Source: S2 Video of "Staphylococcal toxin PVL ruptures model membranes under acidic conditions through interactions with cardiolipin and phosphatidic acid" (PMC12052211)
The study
The authors investigate how Panton-Valentine leukocidin (PVL), a two-subunit pore-forming toxin secreted by Staphylococcus aureus, interacts with host membranes and human macrophages, using model membranes, a CRISPR screen, knockout cells and live-cell imaging.

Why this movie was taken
It is the toxin-treated wild-type condition in a set that also includes wild-type cells without toxin and toxin-treated SGMS1-deficient cells. It shows THP-1 human monocytes differentiated into macrophages, given purified PVL (62.5 ng/ml in the matching figure; not stated for the video). Red is LysoTracker Red, which marks acidic organelles such as lysosomes. Blue (cyan in the frames) is Draq7, a nuclear stain that enters only cells whose plasma membrane is no longer intact. The grey background appears to be bright-field. Single panel, widefield, 10x objective. One frame every 15 min; the printed clock runs from 00:00 to 04:00 (read as h:min). No scale bar is visible.

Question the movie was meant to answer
Do the LysoTracker and Draq7 signals in wild-type macrophages change after PVL is added, and if so, when and in which cells?

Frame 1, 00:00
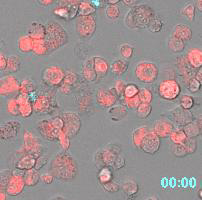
These THP-1 macrophages are working phagocytes with large lysosomal systems, and most begin with acidic organelles and an intact plasma membrane. Their V-ATPases pump protons into the lysosomes, trapping LysoTracker, a weak base, so its signal reports how much acidic compartment each cell maintains. Nearly every cell carries some, but unevenly: compact, rounded cells are strongest and broad, spread ones weaker. This probably combines real differences in lysosome content or differentiation with cell thickness, since widefield at 10x sums signal through depth. In one round cell LysoTracker surrounds a dim centre, probably the nucleus, as expected for cytoplasmic organelles.

Draq7 marks only two small sites, one within a cell cluster and one at the field's edge, so a few cells or remnants were already permeable; this is the baseline for later death.

From other work, PVL's LukS subunit binds the C5a receptor on human phagocytes, then recruits LukF to assemble an eight-subunit pore. SGMS1 makes sphingomyelin, so the companion knockout asks whether that lipid matters. Here the test is whether lysosomes lose acidity, the plasma membrane opens, or both, and in what order. No toxin effect can be judged yet, and the interval since PVL addition is not given.

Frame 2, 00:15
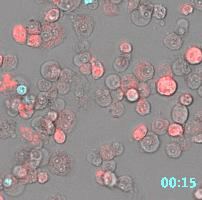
Within one 15-minute interval, most macrophages lose lysosomal acidity and many swell, while their plasma membranes still exclude Draq7. The large round cell in the left cluster shows this well: its strong LysoTracker signal fades to a faint remnant at one side, and a clear, ballooned rim appears around it. Neighbouring cells dim and become translucent too. Several compact cells remain bright, so bleaching or a focus shift cannot easily explain the loss; they may bind less toxin or simply respond later.

Draq7 newly labels only about two cells, one beside the earlier positive remnant and one at the lower left. In most cells, then, lysosomal failure precedes gross membrane rupture.

Swelling suggests ions and water are entering, probably through PVL pores too few or too small to admit much Draq7. Lysosomes could lose their protons by leaking, or because ion imbalance or ATP loss stalls the V-ATPase; LysoTracker cannot tell these apart.

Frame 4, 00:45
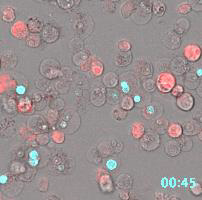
Plasma membranes are now failing one cell at a time, mainly in macrophages that have lost, or are losing, lysosomal acidity. Draq7 rises from a few sites to roughly ten, mostly by 00:30. The lower-left pair of labelled nuclei lies within a cell that was already pale and ballooned at 00:15, as does the nucleus in the lower central cluster.

One cell right of centre links the steps: it is compact and LysoTracker-positive at 00:15, swells with its acidic signal confined to one side at 00:30, then is a pale balloon with a Draq7-positive nucleus and a little residual LysoTracker. Acid loss and rupture can thus overlap.

Many swollen ghosts still exclude Draq7, so swelling alone is not rupture; a second step, perhaps osmotic failure or pyroptotic lysis triggered by potassium loss, probably opens them. Some bright cells prove merely late, dimming in the upper-left cluster, whereas others hold their acidity. One large holdout develops dark, vacuole-like areas, possibly early stress.

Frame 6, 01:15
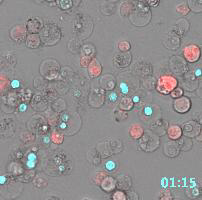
Late-responding macrophages are now collapsing while permeable cells slowly take up more Draq7. The bright cell in the upper-left cluster dims by 01:00 and is a pale balloon by 01:15, with LysoTracker left only on one side and no Draq7. A strongly acidic cell in the left cluster instead loses nearly all LysoTracker and gains faint Draq7 within 15 minutes, so the delay between the two failures varies from cell to cell.

Draq7 sites rise from about ten to roughly fifteen, including faint ones. Several nuclei fill gradually: the pale balloon right of centre goes from speckled to solid, and two sites inside one large balloon brighten over 30 minutes. This weakens my emphasis on sudden rupture; some membranes probably leak slowly through pores or small tears, although DNA accessibility could also affect brightness.

Many ballooned cells still exclude Draq7. The large holdout remains strongly acidic despite clear vesicles at its margin, so that possible stress has not yet become acid loss.

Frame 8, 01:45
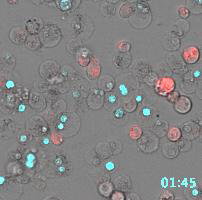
The wave of injury has slowed, and the remaining vulnerable macrophages pass from acid loss to membrane permeability in steps. In the lower-left group, a cell with weak LysoTracker loses it by 01:30 while still excluding Draq7, then has a labelled nucleus by 01:45. Right of centre, a faintly acidic cell first becomes compact and granular, then takes up patchy Draq7 with a pale halo around it; its cytoplasm may have collapsed as the membrane failed. Both support acid loss preceding permeability, here by roughly 15 minutes or less.

Draq7 sites now number about twenty, counting faint ones, and some earlier nuclei keep filling. Yet many pale balloons still exclude the dye, including a neighbour of that collapsed cell which has only just swollen.

LysoTracker fades further in the upper-left cluster. A small upper-central cell still holds its own without ballooning; the signal sits to one side at 01:45, which in a single frame may be only a passing rearrangement or a focus effect. The large holdout and a few compact cells stay acidic, perhaps because they carry less receptor or fewer pores, or repair their membranes better.

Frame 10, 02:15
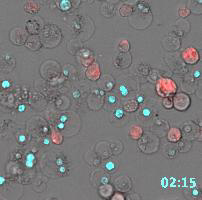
Injury has become sparse, and the survivors look increasingly like a distinct, still-functioning group. Only a few nuclei newly admit Draq7, all faintly. Below an acidic cell at the lower right, a pale balloon shrinks and turns granular by 02:00, then labels by 02:15; at the lower centre, a cell is a pale balloon by 02:00 and labelled 15 minutes later. Swelling can therefore end in contraction, probably as a failing membrane releases fluid. The swollen neighbour of the earlier collapsed cell has also become compact and granular, but still excludes Draq7, while that earlier nucleus fills from patchy to nearly solid.

The large holdout stays acidic, its LysoTracker essentially as strong as at the start, while its clear vesicles rearrange and it extends a pointed protrusion; another acidic cell at lower left draws out a tail. Such shape changes suggest working cytoskeleton and ATP, so the vesicles may be ordinary macropinosomes or membrane repair rather than stress. An acidic cell also moves into view at the upper left, probably by crawling. The small upper-central cell remains acidic and has not ballooned.

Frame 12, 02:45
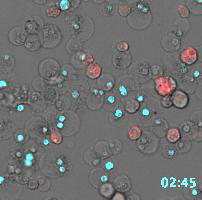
New damage is scattered and faint, while the surviving macrophages keep moving and changing shape. The acidic cell that entered at the upper left travels about one and a half cell diameters in 30 minutes to the Draq7-labelled cell beside it, while its neighbours stay put, and another in the upper centre shifts from over a labelled nucleus to its side. They are probably crawling, perhaps probing dead cells, but no engulfment is visible. The lower-left cell retracts its tail, and the large holdout shortens its protrusion as its clear vesicles move to another side. This fits active cytoskeletal remodelling.

Draq7 appears faintly in several more ghosts: one right of centre, a pale cell at the top edge, one below the acidic upper-right cell and others in the left-hand groups. The lower-centre and lower-right nuclei, labelled earlier, fill further. Old ghosts therefore still become permeable long after losing acidity.

The compact, granular cell right of centre still excludes Draq7, so contraction does not always lead straight to rupture; its smoother outline at 02:45 is probably focus, since nearby ghosts sharpen in the same frame. The weakly acidic, sharply outlined cells beside the holdout also stay intact: low LysoTracker alone does not mark a dying cell.

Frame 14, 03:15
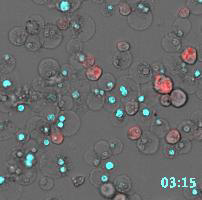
Delayed membrane failure continues in many old ghosts, while several surviving macrophages keep moving. Draq7 enters a nucleus beside the labelled pair in the left-hand group, faintly at 03:00 and more strongly by 03:15, and weaker new signal appears at several other sites, including the left cluster, the lower centre and above the large holdout. The lower-right and top-edge nuclei also fill. This gradual uptake long after acid loss fits slow leakage better than sudden bursting.

The roving acidic cell leaves its labelled neighbour at the upper left and reaches the next permeable ghost. That contact therefore ended without visible engulfment, though the directed travel supports crawling. A small granular, weakly acidic cell among the lower ghosts also lies more than its own diameter further on by 03:15, probably another crawler. The holdout pushes a lysosome-rich lobe toward an adjacent pale ghost by 03:00, then partly rounds up; the ghost shrinks and faint Draq7 appears beside it. The holdout may be probing or nibbling it, but the ghost could also be collapsing independently.

The small upper-central cell becomes oval and its LysoTracker dims without swelling or Draq7 entry. Most other acidic cells are dimmer at 03:15 too, so focus or imaging probably contributes and acid loss cannot be inferred.

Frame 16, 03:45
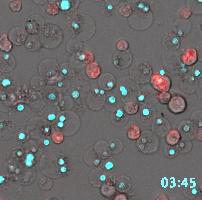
Old ghosts keep becoming permeable, while surviving macrophages go on crawling and maintain acidic lysosomes. The faint Draq7 site above the holdout fills strongly by 03:30. Near the acidic upper-right cell, a ghost above it, unlabelled at 03:15, takes up Draq7 within 30 minutes, and the faintly labelled one below it brightens. New, weaker uptake appears in the left-central ghosts and at the lower centre, hours after the main acid loss and again mostly gradual. The holdout presses against its newly bright neighbour, but that nucleus remains outside it, so contact still is not engulfment.

The roving cell turns back to the bright remnant at the upper left, and acidic cells enter from the field's edges. This suggests searching movement, without proving attraction to dead cells.

LysoTracker is stronger at 03:45 than at 03:15 in most acidic cells, including the small upper-central cell, which has rounded up. Its dimming was therefore not lasting acid loss. The small weakly acidic cell beside the holdout briefly extends a process and also gains signal, but against this general rise and its overlap with the holdout, that is not evidence of reacidification or recovery from PVL.

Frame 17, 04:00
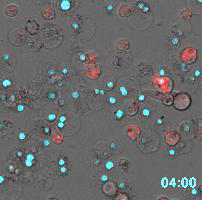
The survivors remain motile to the end, while the dead population barely changes. The roving cell again moves off the bright upper-left remnant, and the acidic cell at the left edge has moved out of view. A small granular, weakly acidic cell now sits beside the bright lower-central nucleus, where none lay 15 minutes earlier. The holdout gathers its lysosomes into two lobes, leaving a clear margin, so its cytoplasm is still being reorganised. Its small neighbour rounds up around a dark, vacuole-like spot, with a thin process trailing to one side, and its LysoTracker falls again.

Draq7 clearly rises in one left-central ghost, while nuclei already labelled stay about as bright on average. Many acidic cells dim slightly as ghost granules sharpen, which suggests a focus shift rather than new acid loss.

Over four hours, most macrophages lost acidity early, usually before membrane permeability, which spread unevenly over hours. A minority stayed acidic and intact. In the companion movies, untreated wild-type cells and two toxin-treated SGMS1-deficient clones show neither the early collapse and ballooning nor the rise in Draq7, which supports a PVL effect that depends on SGMS1.

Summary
THP-1 macrophages keep lysosomes acidic with V-ATPases and, while intact, exclude Draq7. At 00:00 nearly every cell holds LysoTracker and only two sites carry Draq7. By 00:15 most cells have lost much of their lysosomal acidity and many are swelling, probably because ions and water enter through toxin pores; the LysoTracker-positive area falls by about half, and by about four-fifths at 01:00. Plasma membranes then open cell by cell: Draq7 sites rise to roughly ten by 00:45, twenty by 01:45 and about fifty by 04:00, including faint ones. Late responders, such as the bright upper-left cell that balloons by 01:15, usually lose acidity first too. Many nuclei fill gradually, which suggests slow leakage, and some ghosts admit dye only hours after losing acidity. A minority, including the large holdout, stays acidic and excludes Draq7 to the end, while changing shape or crawling. The pores, and whether lysosomes leak or their pumps stall, are not visible here.

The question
Yes, both signals change. LysoTracker falls in most macrophages by 00:15, with others following through about 01:45. Draq7 rises from 00:15 to 04:00, mainly in swollen cells that have lost or are losing acidity. Frames 00:00, 00:15 and 00:45 show the acid loss; 00:45, 02:15, 03:15 and 04:00 show the spreading permeability. In some cells both changes fall within one 15-minute interval, so their order is unresolved. The companion movies link this to the toxin: in the first 15 minutes mean LysoTracker falls about 43% here, but about 5% in untreated wild-type cells and 0 to 7% in two PVL-treated SGMS1-deficient clones. None of those three balloons or gains Draq7 in the same way, so SGMS1, which makes sphingomyelin, appears to be needed for the injury. LysoTracker also fades slowly without toxin, by about half at 01:15 in untreated cells, so the speed of loss together with ballooning is the evidence, not late dimming in survivors. The time since toxin addition remains unknown, and each condition is one small field.

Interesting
1. Some ghosts, notably in the upper-left cluster, exclude Draq7 at 04:00, more than two hours after ballooning. They may be alive behind small pores, or dead with little stainable DNA. The persistence is clear, the cause uncertain. ATP and potassium sensors, a smaller dye and a prior DNA stain would separate these.

2. A minority of cells resists. The holdout keeps essentially unchanged LysoTracker and remodels its margin throughout, while a smooth, weakly acidic neighbour also stays intact. Low receptor or sphingomyelin levels, or membrane repair, could protect them. I am confident of the survival, not the reason. Measuring C5aR1, labelled-toxin binding and sphingomyelin in the same cells, or blocking repair, would test this.

3. Survivors contact dead cells without visible engulfment; the roving upper-left cell repeatedly leaves labelled neighbours. Corpses may lack "eat-me" signals, or survivors may be impaired. This is tentative at 10x and 15-minute intervals. Faster, higher-resolution imaging with fresh macrophages and annexin V would help.

